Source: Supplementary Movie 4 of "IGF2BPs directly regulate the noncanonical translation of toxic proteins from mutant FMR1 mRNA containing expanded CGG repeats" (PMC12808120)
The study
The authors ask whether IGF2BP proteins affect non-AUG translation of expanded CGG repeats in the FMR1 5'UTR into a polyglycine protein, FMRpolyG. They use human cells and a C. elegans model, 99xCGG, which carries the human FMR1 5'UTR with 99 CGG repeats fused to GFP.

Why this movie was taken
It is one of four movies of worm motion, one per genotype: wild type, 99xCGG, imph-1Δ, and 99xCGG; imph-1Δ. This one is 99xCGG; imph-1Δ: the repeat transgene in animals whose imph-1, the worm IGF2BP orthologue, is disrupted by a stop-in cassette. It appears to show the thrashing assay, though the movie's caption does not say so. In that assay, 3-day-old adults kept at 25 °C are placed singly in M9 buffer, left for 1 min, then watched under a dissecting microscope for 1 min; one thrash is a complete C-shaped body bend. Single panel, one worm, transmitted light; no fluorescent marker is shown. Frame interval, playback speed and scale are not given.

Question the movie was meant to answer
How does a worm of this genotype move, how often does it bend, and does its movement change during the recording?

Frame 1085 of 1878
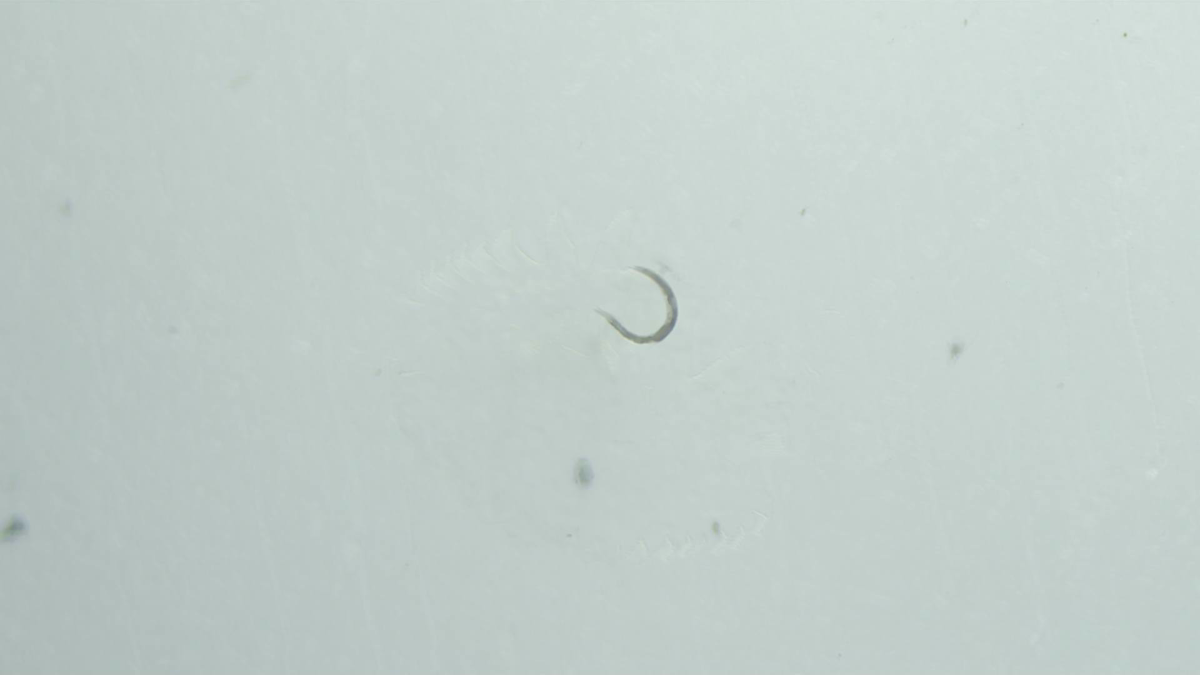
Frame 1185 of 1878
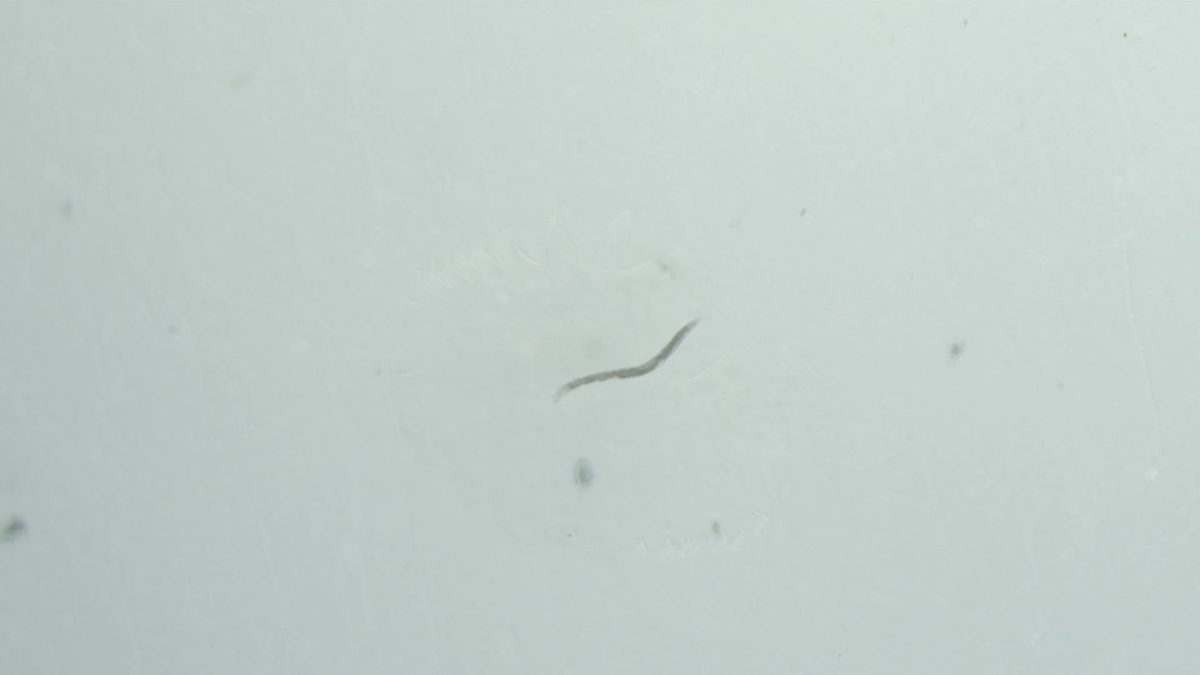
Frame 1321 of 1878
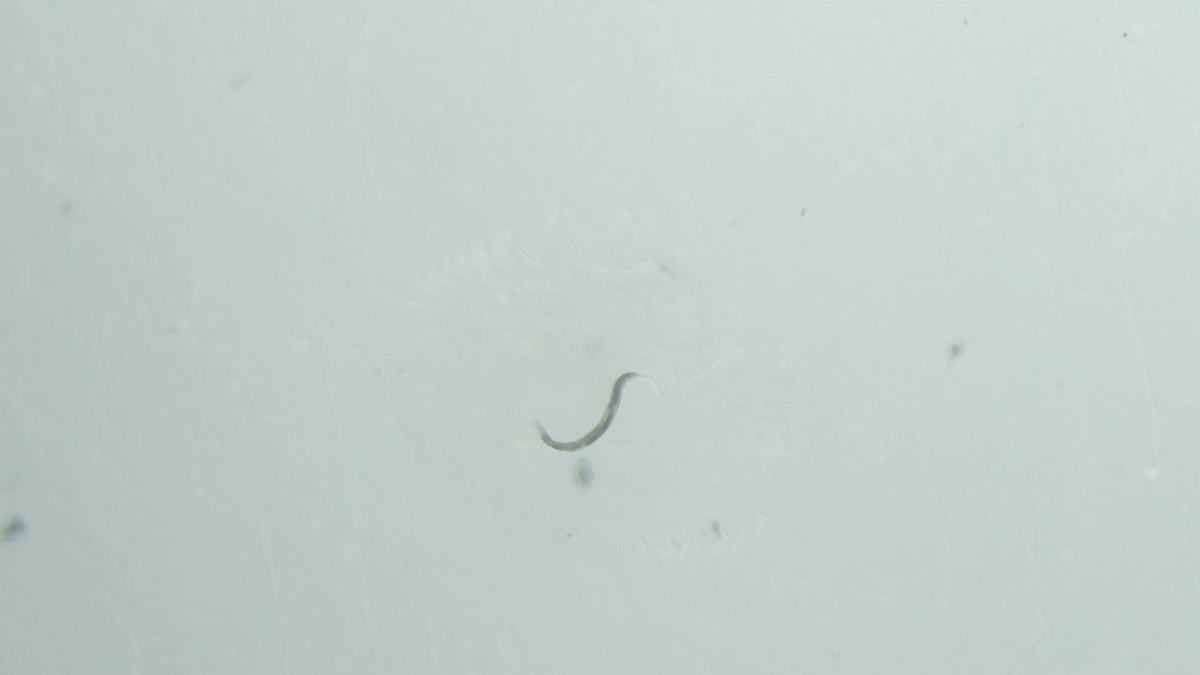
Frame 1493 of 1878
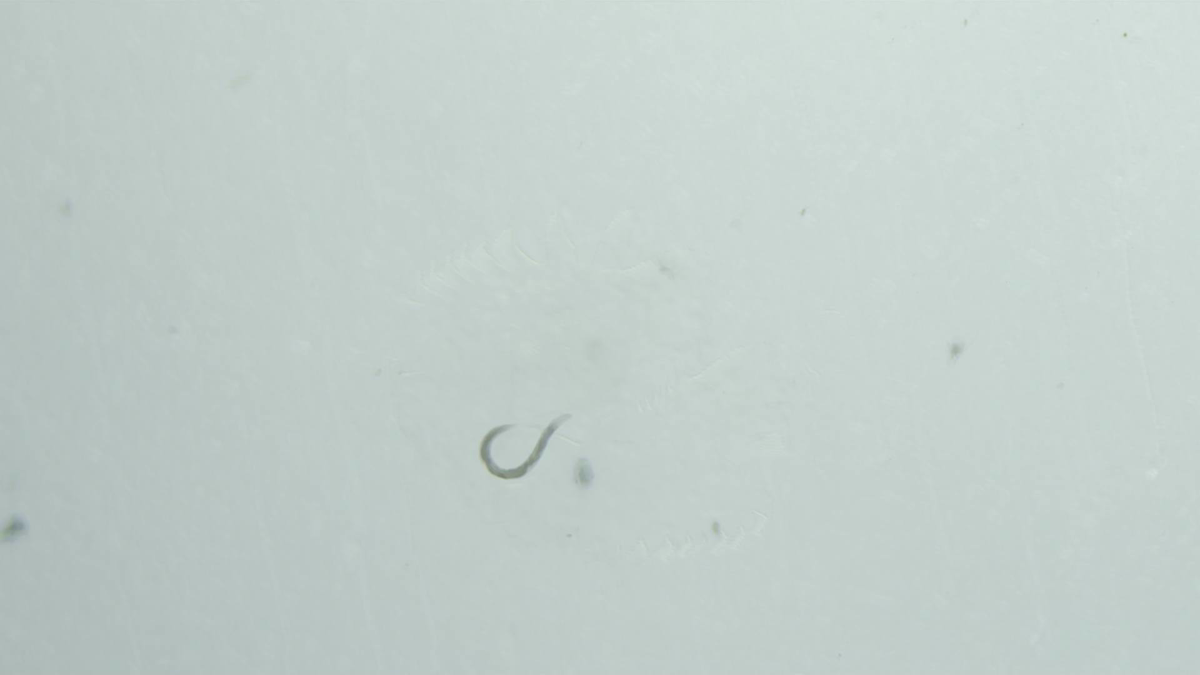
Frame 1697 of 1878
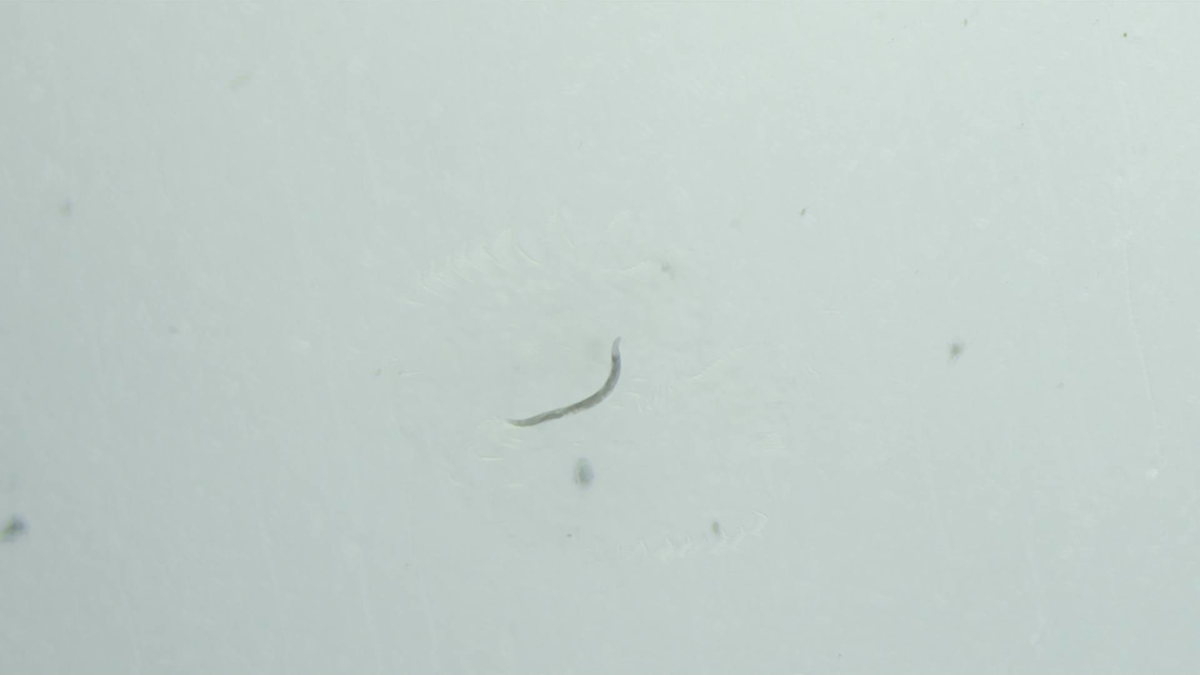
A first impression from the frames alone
A reversible low-propagation state: the head keeps cycling while bends fade behind the midbody. The notes record that from about 1256 the rear half bends less. From about 1289 the tail tip stays hooked, and progress falls to about 6% of body length per stroke from about 10%. After the coil (about 1545-1600) the head still alternates every 31-33 frames, but the bends fade by midbody and the worm hardly advances. From about 1600 whole-body waves return. The companion 99xCGG worm was described in the summary as making weak head bends that fade toward a constantly hooked tail. This animal may therefore slip briefly into a milder form of the repeat phenotype, so any rescue could be intermittent rather than complete. The episode also suggests that the head rhythm can run while its transmission to posterior motor neurons or muscle fails. One worm cannot separate this from tail drag or normal state switching.

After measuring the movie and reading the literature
Worm's tail briefly stops following its head
In one swimming worm that carries the repeat and lacks imph-1, rear-body bends faded to about a third of normal while the head kept beating and the tail tip stayed hooked to one side, then recovered; the cause is untested and the tail tip was touching a surface.

The tests that would settle the cause (more worms, swimming off the floor, neural or muscle recording) cannot be run on these movies. What follows is one worm per genotype.

A swimming worm makes a bend at the head and passes it to the tail. I traced midlines in all four movies and mapped bending along the body. In this 99xCGG; imph-1Δ worm the pre-coil episode is real. Rear bending, normally 1.9-2.4 (SD of curvature, body-length units), falls to 0.75 at frames 1360-1428 while the head beats about every 26 frames, against 24 before. Ordinary overlapping windows this low: 0 of 96 in this worm, 0 of 153 in wild type, 0 of 142 in imph-1Δ. The tail end is one-sided in three stretches, up to 100% of frames.

Several measurements cut against the reader. The loss is graded from about 1173. Front bending also weakens, from 3.0 to 1.8. At 1240-1360 the rear/front ratio is only at the edge of the wild-type range. After the coil, at 1545-1600, front and rear fall together and the ratio, 0.56, is within that range, so this second stretch is weak bending overall rather than failed transmission. Recovery at 1600 is partial; the tail is hooked again at 1640-1705, and full waves return after about 1745.

Is it a mild repeat phenotype? The 99xCGG worm shows fading waves and a one-sided tail throughout (ratio 0.22-0.34). Thus 2 of 2 repeat worms and 0 of 2 others show low rear bending, too few to attribute it to the repeat. The 99xCGG hook is also fixed and stronger further forward, and its head beats at about half the rate, though tail-end curvature is similar.

The strongest rival is mechanical. The tail tip leaves persistent marks on a surface, packed where it slows. Yet this worm laid similar marks at 850-1100 with full rear bending, so contact is not sufficient; firmer sticking remains possible. A state change around the coil is also open.

The source paper plots only thrash counts (Fig. 7F) and does not describe wave shape or tail posture in the passages read. Fading toward the tail is an established measure (attenuation, PMC4102393), and head and rear rhythms can separate (PMC5780042). What is left as new is one reversible stretch in one double-mutant worm. I give the repeat-linked, intermittently rescued reading 0.14.

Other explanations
(1) Tail tip catching on the dish or a film, about 35%. For: packed persistent marks, slow tip, hook. Against: marks with full rear bending in the same worm. Marks are also seen in wild type and, faintly, imph-1Δ, but I did not show that the tail made those, nor count marks per stroke. Contact strength cannot be measured.
(2) Ordinary state change around turns, about 30%, part of the internal 50%. For: fading leads into the coil (about 1436) and the second low stretch lies between the coil and the fold (1709-1745). Against: on the kymograph the deep turns at about 793 and 980-1085 have no such prelude (not separately quantified).
(3) Intermittent repeat phenotype, about 15-20%, the rest of the internal share. For and against as above; one worm per genotype.
(4) Out-of-plane bending or rolling, about 10%. Apparent length stays near normal outside coil and fold, which argues against but does not exclude it.
(5) Tracing or frame artefact, <3%: fading is visible by eye.

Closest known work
Nearest: PMC4102393 (CeleST, passages opened). Same: attenuation, the loss of bend range from head to tail in swimming worms, 100% meaning active head and still tail, plotted over time. Left as new: a reversible stretch with a one-sided tail tip in a CGG-repeat; imph-1Δ worm, n=1.
PMC5780042 (passages opened): head and rear can decouple, rarely without perturbation, and mechanical load shapes undulation. Differs: the tail there beats faster rather than fading.
PMC4140470 (not opened; abstract opening): CGG RNA in one worm sensory neuron pair impairs olfactory adaptation.
PMC12808120 (source, passages opened): thrash counts only.

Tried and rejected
First tracing script gave no output and was rewritten; a script failed on an array size and was fixed. A full-movie background was rejected because the 99xCGG worm hardly moves and the dish shifts in two movies. Orientation flips across the coil and in the imph-1Δ movie were corrected from swim and wave direction. Rejected claims: a clean switch at 1256; a selective rear failure after the coil (front falls too); full recovery at 1600; tail contact as a sufficient cause; surface marks as unique to repeat worms. Searches on rear-bend loss and surface contact found no closer match.

